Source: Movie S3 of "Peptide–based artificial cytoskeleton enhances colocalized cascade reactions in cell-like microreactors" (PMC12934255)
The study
The authors make cell-sized water-in-oil droplets by microfluidics, let the short peptide FFM (Phe-Phe-Met) self-assemble into fibers inside them as an artificial cytoskeleton, and run a two-enzyme reaction in the droplets. There are no living cells.

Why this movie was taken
It compares the reaction in droplets without fibers (left panel) and with FFM fibers (right panel), at 200 mM glucose. Glucose oxidase (GOx) uses glucose and oxygen to make hydrogen peroxide; horseradish peroxidase (HRP) uses the peroxide to turn Amplex Red into resorufin, which is fluorescent (emission 584 nm). The yellow signal is taken to be resorufin; the movie caption does not name the colour. Enzymes and substrates are mixed on the chip just before the droplets form. Fluorescence microscopy time-lapse, one frame every 3 min, from 3 to 33 min. No clock or scale bar is visible in the frames supplied, and the droplet size for this movie is not stated.

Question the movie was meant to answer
How does the fluorescent product signal change over time in droplets with and without peptide fibers?

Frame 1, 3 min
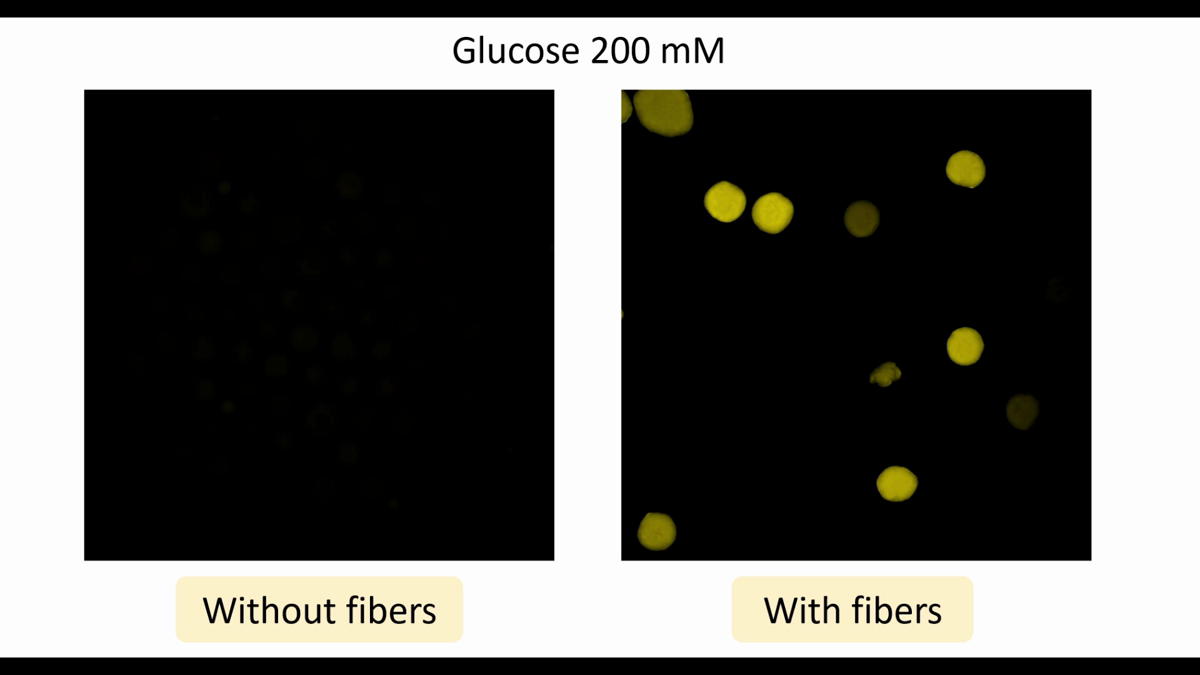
Each droplet is a sealed aqueous reactor in oil, where two enzymes work in relay: GOx oxidizes glucose with dissolved oxygen and releases hydrogen peroxide, which HRP spends turning Amplex Red into fluorescent resorufin. With glucose at 200 mM, oxygen or enzyme activity is more likely than sugar to limit the first step. FFM fibers fill the role of a cytoskeleton, and the experiment asks whether that scaffold changes how product builds up. In other systems scaffolds can concentrate enzymes, although for free GOx and HRP, bringing the two close together gave no gain by itself because peroxide diffuses so fast (PMC5196434).

By 3 min about ten fiber-containing bodies already hold visible resorufin, widely spaced in a black field; most of them glow throughout, while the fiber-free droplets are barely above background. A few are much dimmer, perhaps at an earlier stage, unequally loaded, or out of focus. The black space need not be empty oil: in the authors' 83.3 mM run, unlit fiber-containing droplets stand as dark outlines around a few lit ones. Some lit droplets have slightly angular outlines and one small body is lumpy, which may mean an internal network resists the rounding pull of surface tension, though no individual fibers are resolved.

Because the reaction began at mixing, this frame is not time zero. Faster catalysis in the lit droplets fits the contrast, but so would an earlier start, or resorufin retained or brightened by peptide; the coming rates should help.

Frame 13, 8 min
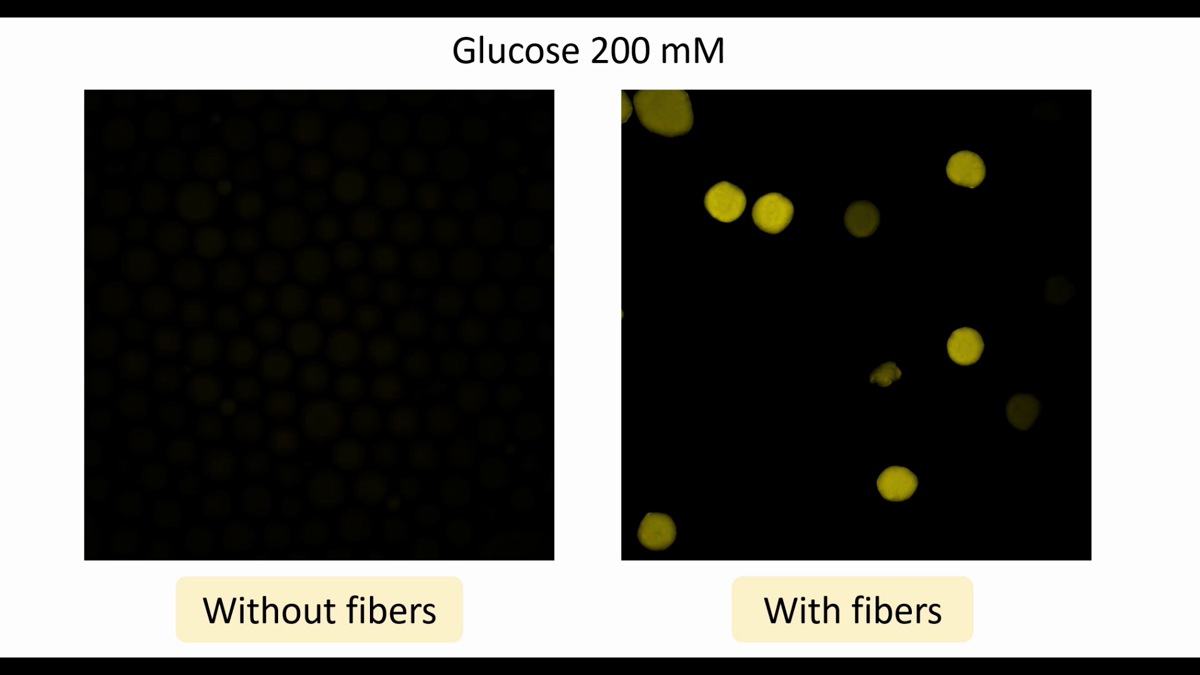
The fiber-free droplets seem to be building resorufin slowly and nearly in step: a packed population, mostly lost in the background at 3 min, now shows as faint, evenly filled discs. The gain is tiny and close to the black level, where video compression could hide or exaggerate it. The largest of these droplets look nearly as wide as the bright fiber-containing ones, so if both panels share a magnification, size is unlikely to explain the contrast. Oxygen supply may differ, since crowded fiber-free droplets must share what the oil carries.

The lit fiber-containing droplets barely change, slipping together by about 6%, which is more likely an imaging shift than chemistry. Bright and dim droplets keep their ranking and sit below the display maximum, so a display ceiling does not set their levels. The dim ones may be early in filling or may have stalled, for lack of oxygen or Amplex Red or because peroxide inactivated their HRP; holding steady over one exposure step cannot say which. Production has not ended everywhere, because one nearly invisible droplet near the edge has brightened slightly and another has just become detectable. That hints at unequal starts rather than one shared burst at mixing.

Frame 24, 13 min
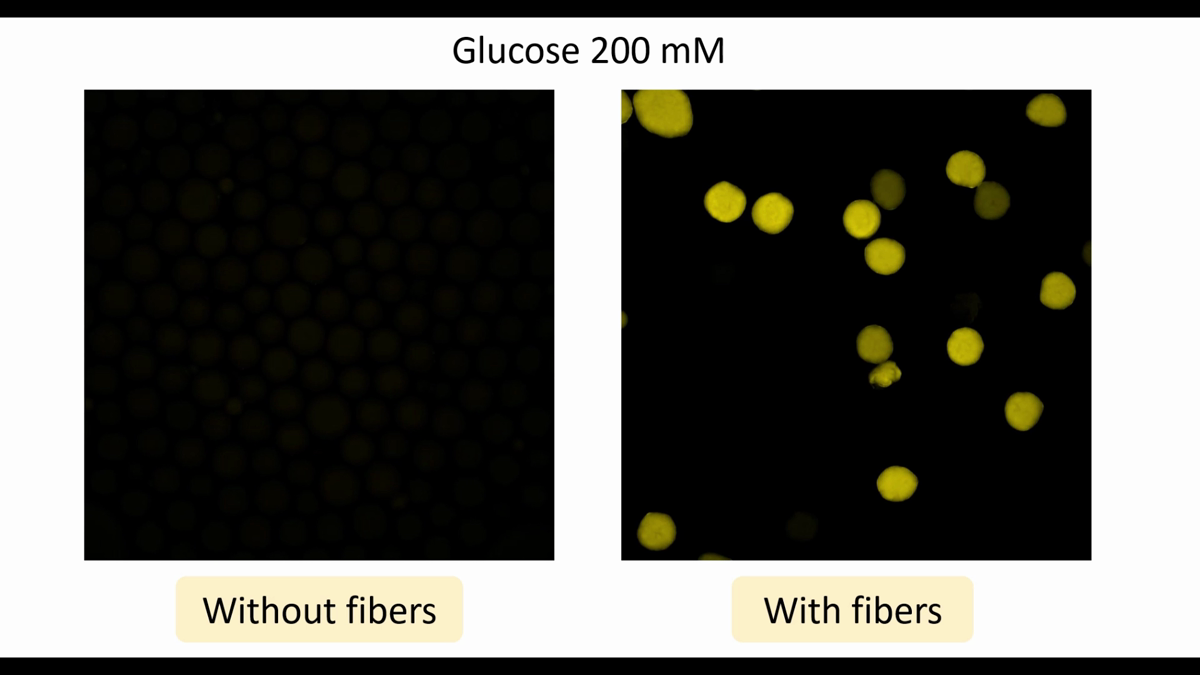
The fiber-containing droplets are switching on one at a time. Each stays dark, then fills with resorufin within about 3 to 6 minutes and levels off. Several droplets that were dim at 8 min now glow fully in the same place, so they had been starting rather than stalled, and others have emerged from the dark. Their plateaus are not equal, differing by about 1.5-fold while staying below the display maximum, so a detector limit is unlikely; each droplet probably runs through its own supply of Amplex Red or settles where synthesis and loss balance.

Unequal lags probably reflect different start times, fiber assembly or enzyme loading. Several newcomers touch glowing droplets, so peroxide or resorufin might also be crossing the oil; in other fluorinated emulsions almost half of a resorufin load moved to empty droplets in 30 min with a PEG-based surfactant (PMC6778136). Isolated droplets light up too. Droplets settling into focus could mimic switching on, but the faint ones are already nearly full width, and in the 83.3 mM run dark droplets light up where their outlines already stood.

The fiber-free droplets gain almost nothing over this interval, so a head start alone no longer explains the contrast well.

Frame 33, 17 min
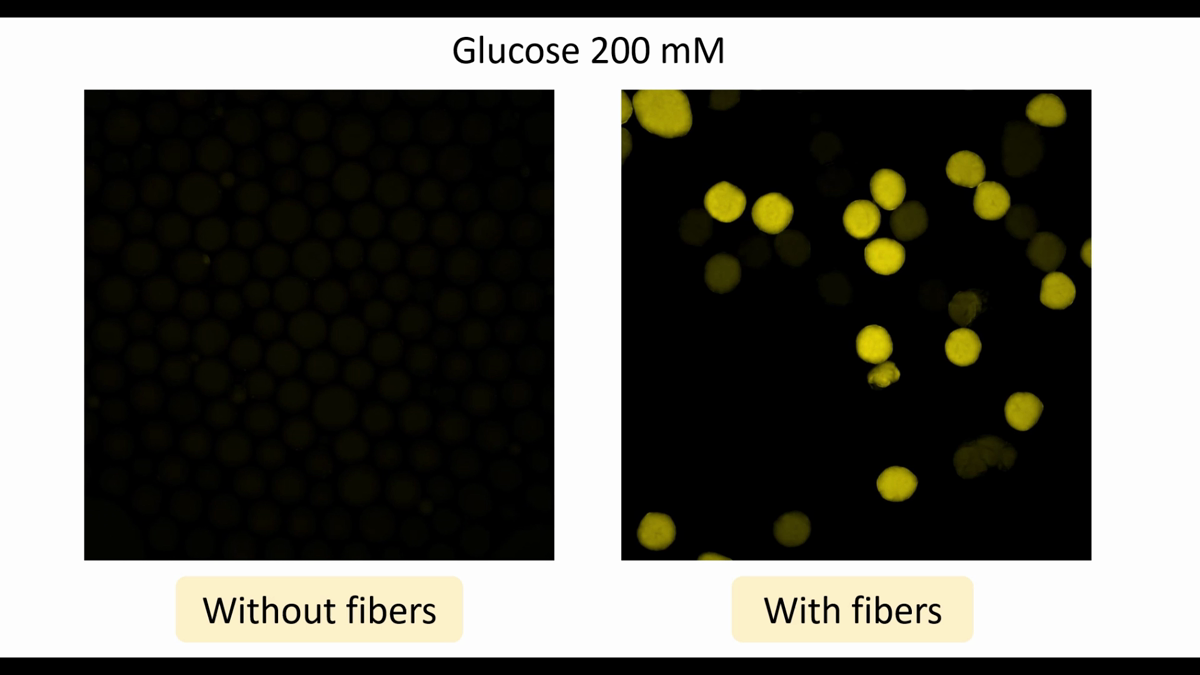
A second, larger cohort of fiber-containing droplets has begun to accumulate resorufin, while the three that were half-filled at 13 min have levelled off among the bright ones. About a dozen faint bodies now stand where almost nothing showed, and the droplet that was barely visible near the lower edge has brightened. Many reactors were evidently present but dark, with no measurable product while the fiber-free droplets already showed a faint glow. If the two panels share settings, fiber-containing reactors first pass through a true lag rather than running fast from mixing.

So many starting together suggests either similar lags or a shared trigger. In this step, droplets beside a lit one start more often (7 of 23) than those without such a neighbor (1 of 46), which keeps peroxide or resorufin transfer through the oil plausible, although a local gradient in mixing or oxygen would cluster them too. Two newcomers are lobed and ragged, probably collapsed droplets or peptide aggregates; product made there or dye bound to peptide could light them.

Fiber-free droplets also brighten slightly, nearly all of them together by about a quarter of their faint signal. They remain near background, so the contrast is widening mainly through recruitment of new fiber-containing droplets.

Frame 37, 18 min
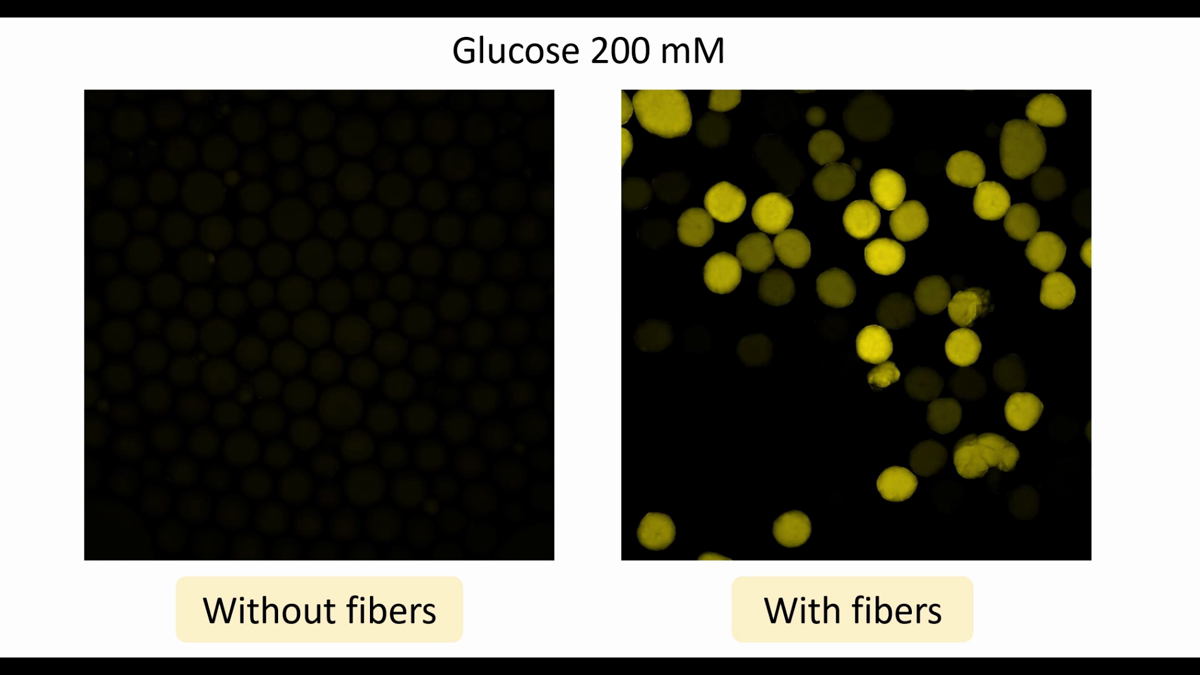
Resorufin production is spreading through the fiber-containing population. The cohort that was faint at 17 min is now moderately to strongly fluorescent, and a third cohort is appearing where nothing showed before. Droplets that lit earlier generally remain brighter, as expected if each follows a similar fast course after its own lag. The jump comes in a single step, so the 3 min sampling probably hides the intermediate stages.

Many newcomers border lit droplets, and some clusters grade from bright to faint outward, but contact itself now gives little advantage: 5 of 16 dark droplets beside a lit one start, against 12 of 44 without such a neighbor. That weakens the neighbor influence suggested at 17 min and leaves staggered independent starts, perhaps ordered by a broad gradient in mixing or oxygen. Simple sharing of existing dye also fits poorly: the very earliest droplets lose only about 5%, far less than the others gain.

The large lobed body has also brightened, so intact round shape is not needed for signal, whether from local synthesis or peptide-bound dye. Fiber-free droplets shift slightly as a pack, and nearly all gain a little resorufin signal, about a tenth over the last step.

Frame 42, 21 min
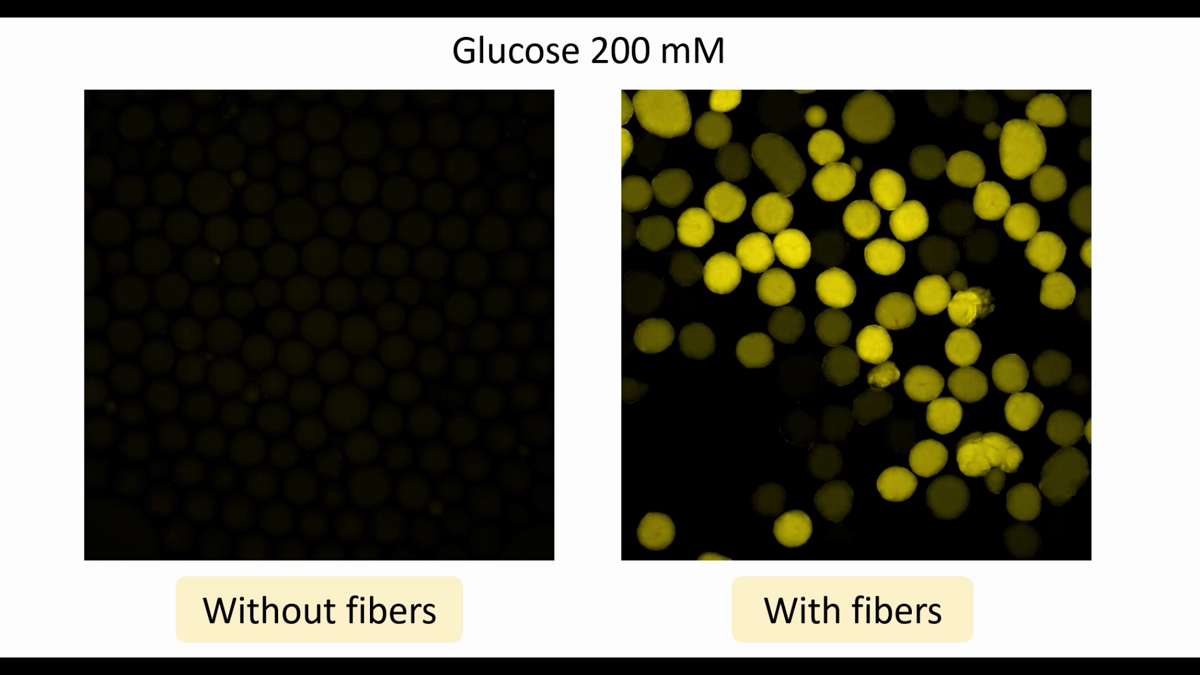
Resorufin production is still recruiting fiber-containing droplets, while the earliest producers may be past their peak. The faint cohort from 18 min is now moderately to strongly fluorescent, and another dim set has appeared, much of it between lit droplets and along the edge of the dark lower-left region. About half of the dark droplets start in this step whether or not a lit one is beside them, which fits staggered lags better than a push from neighbors.

Several early-lit droplets have dimmed slightly, while neighbors that lit later now outshine them. Because droplets in one field change in opposite directions, a lamp or gain shift alone cannot explain it, and the level reached by the first producers looks more like a transient peak than a plateau. Excess peroxide with HRP is known to oxidize resorufin further to weakly fluorescent products; photobleaching or dye leakage is also possible. The losses do revive some dye sharing as a possibility, but the gains are nearly thirty times larger, so new synthesis dominates.

The fiber-free droplets drift together and again brighten slightly as a population, so their reaction is slow rather than stopped.

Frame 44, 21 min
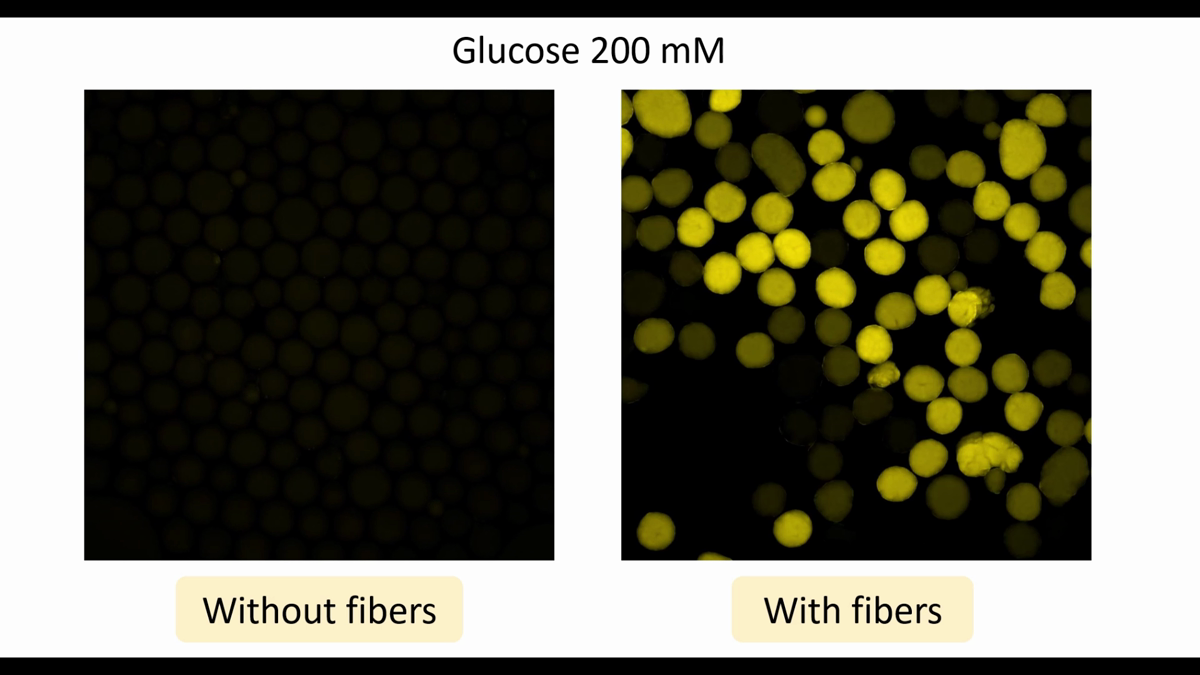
Neither droplet population visibly changes here: every fiber-containing droplet keeps its resorufin level, and the fiber-free droplets stay near background. The movie is almost certainly still showing the same 3 min exposure, so this stillness does not mean that catalysis has paused, and it neither supports nor weakens the late dimming I described.

The held view does show how unsynchronized the fiber-containing reactors are, with droplets of similar size ranging from barely detectable to brightly fluorescent. Size alone therefore does not set a droplet's progress; lag, enzyme or fiber loading, or neighbor influence could. Resorufin fills most droplets fairly evenly, as expected for a small dye that diffuses across a droplet well within the sampling interval. A few droplets have thin internal streaks, and some dim ones have slightly brighter specks at the rim. These could be peptide bundles or material at the oil interface, but wrinkling would look similar, so they do not establish that product forms on fibers.

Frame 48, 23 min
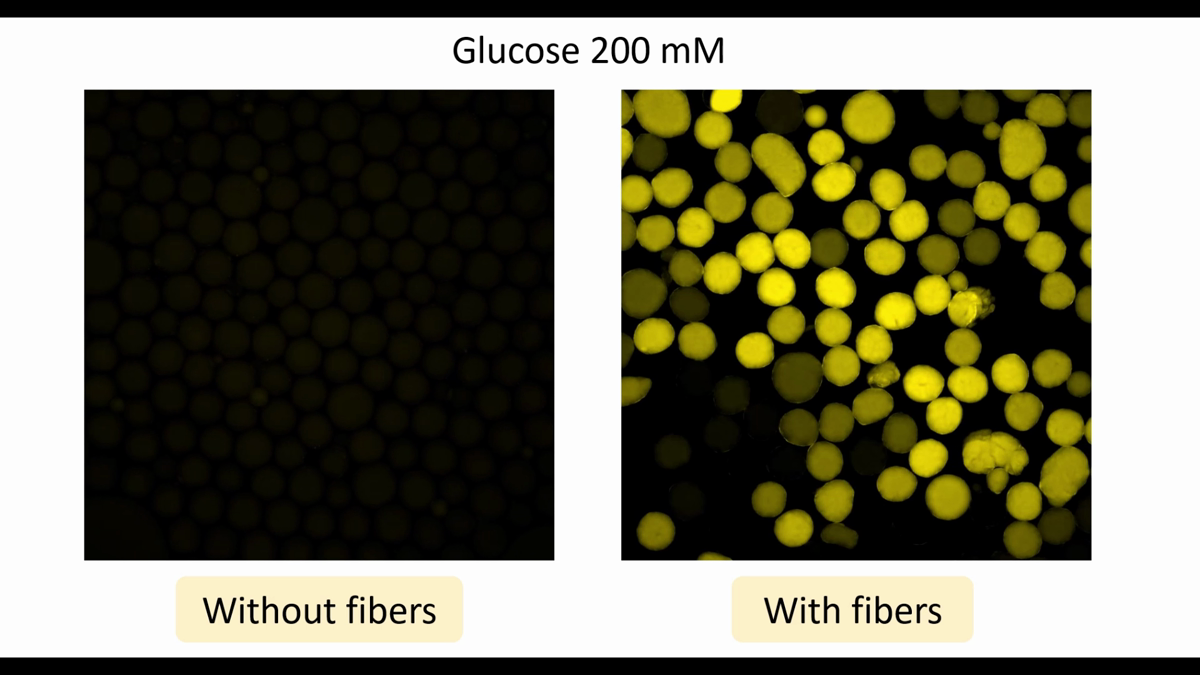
Resorufin production has swept through most of the remaining fiber-containing droplets: nearly all that were dim at 21 min are now moderately to strongly fluorescent, including the elongated one and several large ones. The lit region is also advancing into the dark lower-left area, where its former border has brightened and a new faint set appears beyond. This graded order suggests a broad local gradient in oxygen, mixing or loading rather than purely random lags. It does not look like a contact effect: in this step none of the six dark droplets beside a lit one started, while four of nine without one did.

Early producers are now clearly declining. Several intact droplets and the small lumpy body have dimmed while adjacent, later droplets gained, strengthening the rise-and-fall course. The first-lit droplets are also changing shape: corners they carried until about 18 min are softening, and they are becoming round and smooth at unchanged width. Their internal network may be yielding, perhaps because peroxide oxidizes the methionine of FFM, though the fibers themselves are not seen. Over-oxidation by peroxide and HRP would explain the dimming, but leakage or bleaching after synthesis ends would too. Gains far exceed visible losses, so redistributed dye alone is unlikely.

The fiber-free droplets rearrange and most gain slightly more signal, remaining near background.

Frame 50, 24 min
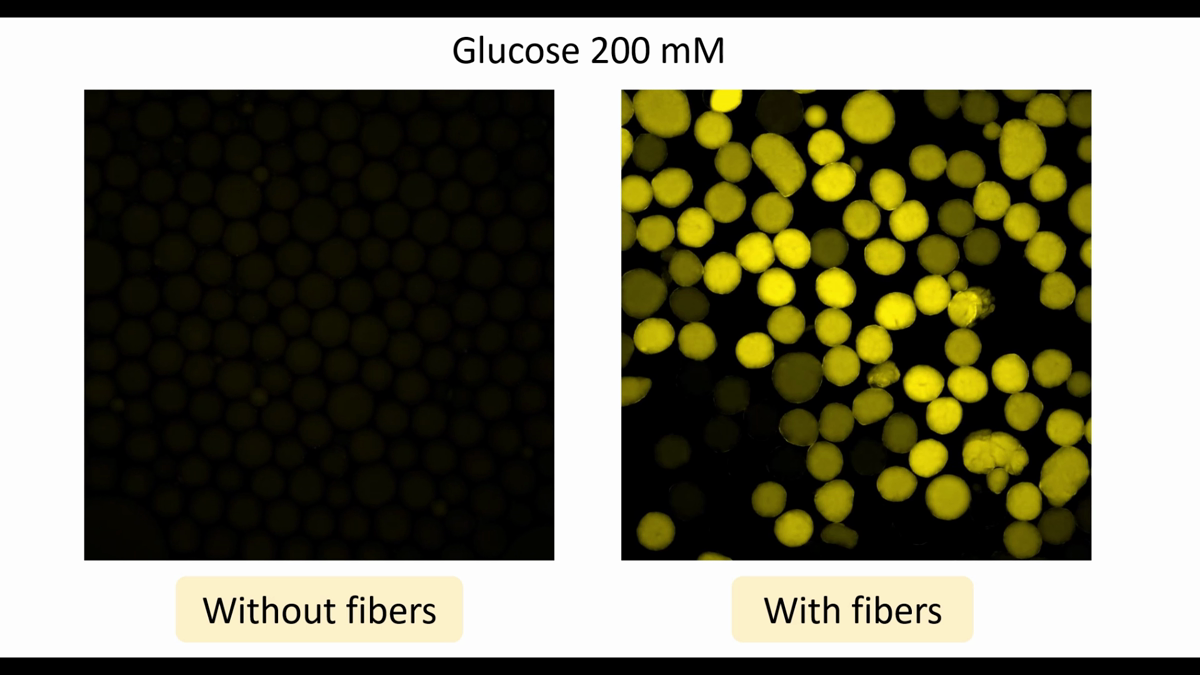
Neither population visibly changes over this interval: the fiber-containing droplets keep their resorufin levels and the fiber-free pack stays near background. This is most likely the same 3 min exposure still being held, so the stillness says nothing about whether catalysis has slowed, or whether early producers are still losing signal.

The held view does qualify my 23 min reading. Several dim fiber-containing droplets sit against or close to strongly fluorescent ones, including a nearly dark one near the upper edge, so a lit neighbor is not enough to start a droplet. Peroxide or dye crossing the oil could still contribute, but each droplet's own lag, perhaps set by enzyme loading or fiber content, probably matters too.

Among the fiber-free droplets, a few of the smallest are slightly brighter than larger neighbors. Faster oxygen entry through their greater surface per volume is one possibility; different contents or focal height are others.

